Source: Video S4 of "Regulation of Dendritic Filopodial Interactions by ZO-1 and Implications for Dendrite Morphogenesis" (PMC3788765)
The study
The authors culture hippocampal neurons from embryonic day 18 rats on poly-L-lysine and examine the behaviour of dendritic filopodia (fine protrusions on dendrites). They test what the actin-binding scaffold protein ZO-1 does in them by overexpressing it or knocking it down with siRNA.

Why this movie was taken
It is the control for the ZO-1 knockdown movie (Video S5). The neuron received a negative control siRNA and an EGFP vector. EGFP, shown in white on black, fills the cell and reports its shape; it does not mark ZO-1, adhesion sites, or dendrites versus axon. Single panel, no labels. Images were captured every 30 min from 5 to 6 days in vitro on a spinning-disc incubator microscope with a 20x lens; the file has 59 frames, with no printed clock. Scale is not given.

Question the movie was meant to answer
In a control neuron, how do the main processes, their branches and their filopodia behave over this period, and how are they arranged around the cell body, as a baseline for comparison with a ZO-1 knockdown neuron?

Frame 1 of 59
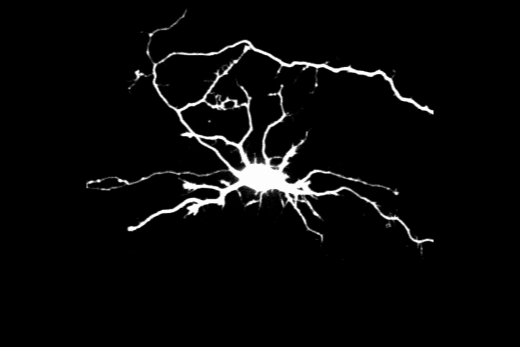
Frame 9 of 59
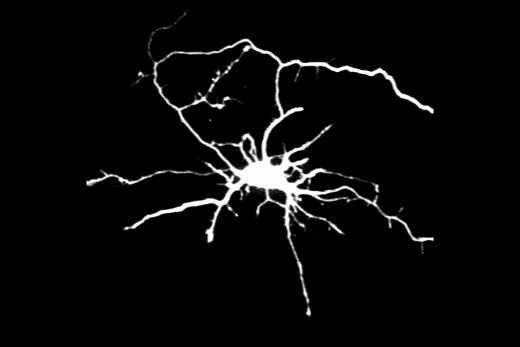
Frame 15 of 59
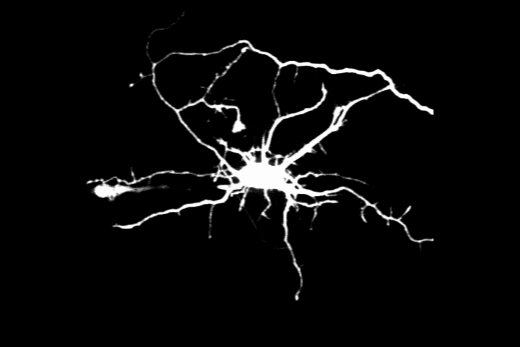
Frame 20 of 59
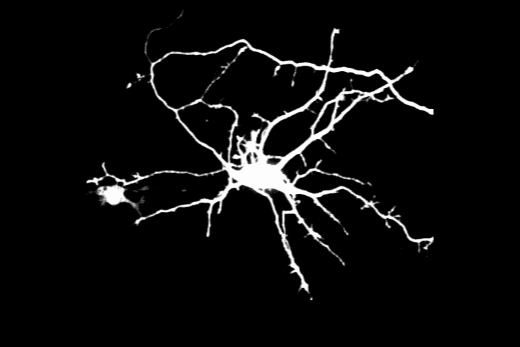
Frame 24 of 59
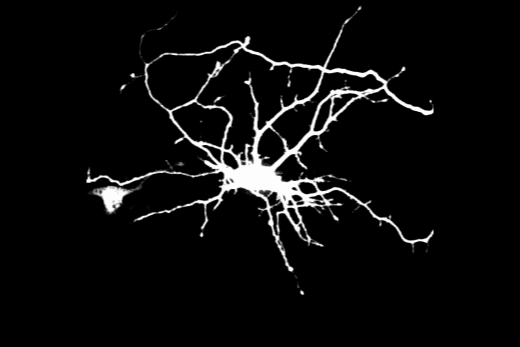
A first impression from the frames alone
The long neurite changes calibre near places where other processes meet it. Seen: in the first frames the long neurite is thin near the soma and becomes thick around the point approached by a second, fading neurite from the same soma. A thick process later links to about that point (frames 9-15). Late on, the long neurite's middle thins while the part beyond the new contact made at about frames 50-53 stays thick. Inference: the outer part may be supplied through a junction, may once have been the continuation of the fading neurite, or may belong to another cell that this neuron's neurite runs along. Cytoplasmic continuity between sister neurites would be unusual and is not shown.

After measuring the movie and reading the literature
A long neurite thickens outward, then slowly thins
In one control neuron a long process is thinner near the cell body than farther out and its middle thins over about a day, mostly as a smooth gradient; only one of three named touching points had even a borderline local jump in width, and no cause was tested.

What cannot be tested comes first: one colour, clipped pixels and a neurite that leaves the field mean that this file cannot show whether the outer part belongs to this cell, or whether anything passes through a contact. No step was planted as a positive control.

The long process leaves the cell body up and left, bends at an apex and runs off the right edge. I traced it in all 59 frames and measured width with each crossing masked.

Two things are seen. It has a reverse taper, about 3 px on the soma side of the apex and 4.4-4.75 px far out in frames 1-5. It thins with time, from about 4.0-4.3 to 2.2 px in the middle and 5.1 to 3.65 px beyond the late contact; amounts depend on threshold. A lower-right neurite kept 3-4 px and lit area rose, against bleaching.

The link to contacts is weak. One of three named contacts, the apex, has a borderline step: 0.85 px against 0.42 +/- 0.45, matched at 6% of positions, and still there in frames 14-19. The frame 9-15 link and the frame-52 contact have none. Against my reading, an older crossing at x 322 is borderline late (0.62 against 0.24, 8%).

Timing mostly speaks against supply through junctions. The link broke by frame 16-17 without the outer part narrowing. The fading neurite shrank to 2.25 px by frame 17 while the outer part widened, though its trace later rebounds. Middle thinning began about frame 24 and resumed at 48-51, before contact at 52. The upstream/downstream ratio falls after that contact (0.97 to 0.89), and the change there is somewhat more negative than at positions well away from it, so a contact effect is unlikely but not excluded.

I favour one continuous process, probably the axon, at about 60%. A second labelled cell running along it is next at about 22%. Cause and identity are inferred.

None of four other movies shows the step, though no masked test was run there. Of four long neurites in Videos S4 and S5, one has reverse taper and two thin with time.

The paper shows this cell in Fig 4Ba with the neurite unmarked and plots no calibre. Axon diameter varying in space and time is established (PMC6131297; PMC9406316), as are shaft crossings and zippers that need electron microscopy to tell apart (PMC5478281). What is left as new is one example. Imaging the outer part's source, or bleaching EGFP on one side, would settle it.

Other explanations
1. The outer part belongs to another labelled cell running along this neuron's thinner neurite: about 22%. For: reverse taper, borderline early apex step, thick signal entering from the right edge. Against: no end or gap is resolved, the slope continues on both sides of the apex, and the step is lost by frames 47-59 without a visible tip withdrawing. Not excluded: one colour, 20x lens, clipped pixels, source off-field.
2. The fading neurite is a sister branch lying on the shaft and overlap makes the apex step: about 8%. For: its foot slides along the shaft in frames 2-6. Against: the step persists in frames 14-19, beyond the 9 px mask.
3. Contact changes calibre, by supply or signalling: about 6%. For: the upstream/downstream ratio falls after frame 52; the earlier thinning overlaps an earlier crossing at the same place (approach box lit frames 14-35); the x~322 step is borderline late. Against: the change at 384 is -0.36 px, but other positions range from -0.53 (365, overlapping windows) to +0.95; away from the contact the most negative is -0.29 (305), so the sign is mildly in favour. The second thinning phase began at about frame 48-51, just before contact.
4. Stretch: the apex moved 13 px and the shoulder 11 px left, so about 2 px in 135. Too small to be the main cause.
5. Focus, display or threshold: clipping exaggerates differences and thin parts flicker near threshold (frames 15-16, 39-45). The lower-right neurite kept 3-4 px, against a global change; local lifting out of focus remains possible. About 4% as the whole explanation.

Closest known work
Nearest opened: PMC6131297 (passages), review: the diameter of one axon fluctuates in space and time, and actin rings narrow with time in cultured neurons. Same: a non-uniform, narrowing process. Left as new: only this example of a reverse taper with mid-shaft thinning, in one neurite.
PMC5478281 (opened, passages): mouse olfactory axon shafts zip, unzip or cross; electron microscopy was needed to tell simple from entangled zippers. Same: shaft contacts and plain crossings. Differs: cell type, no calibre study of a single shaft.
PMC9406316 (opened, passages): non-uniform support gives large diameter differences within one CNS axon. Differs: varicosities on holey film; uniform surfaces gave rather constant diameters, unlike here.
PMC12114523 and PMC11661087 (abstract openings only): zebrafish touch-axon calibre is dynamic. Differs: animal, in vivo.
PMC5660205 and PMC7105375 (abstracts only): actomyosin and tension control axon diameter.
Searches for sister-neurite fusion returned no match in cultured hippocampal neurons; the search is limited to titles and abstracts.

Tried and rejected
Supply through the frame 9-15 link (outer part did not narrow on its loss). Supply through the fading neurite (weaker test: its trace rebounds after frame 17). A step at the frame-52 contact. A contact-specific ratio change (not convincing, mildly negative at the contact). Stretch. Global bleaching or splicing. Link values after frame 16 in a check follow a dendrite and were not used. No step was planted as a positive control, so the size of step that could be missed is unknown; absence of a step at two contacts is therefore only moderate evidence.

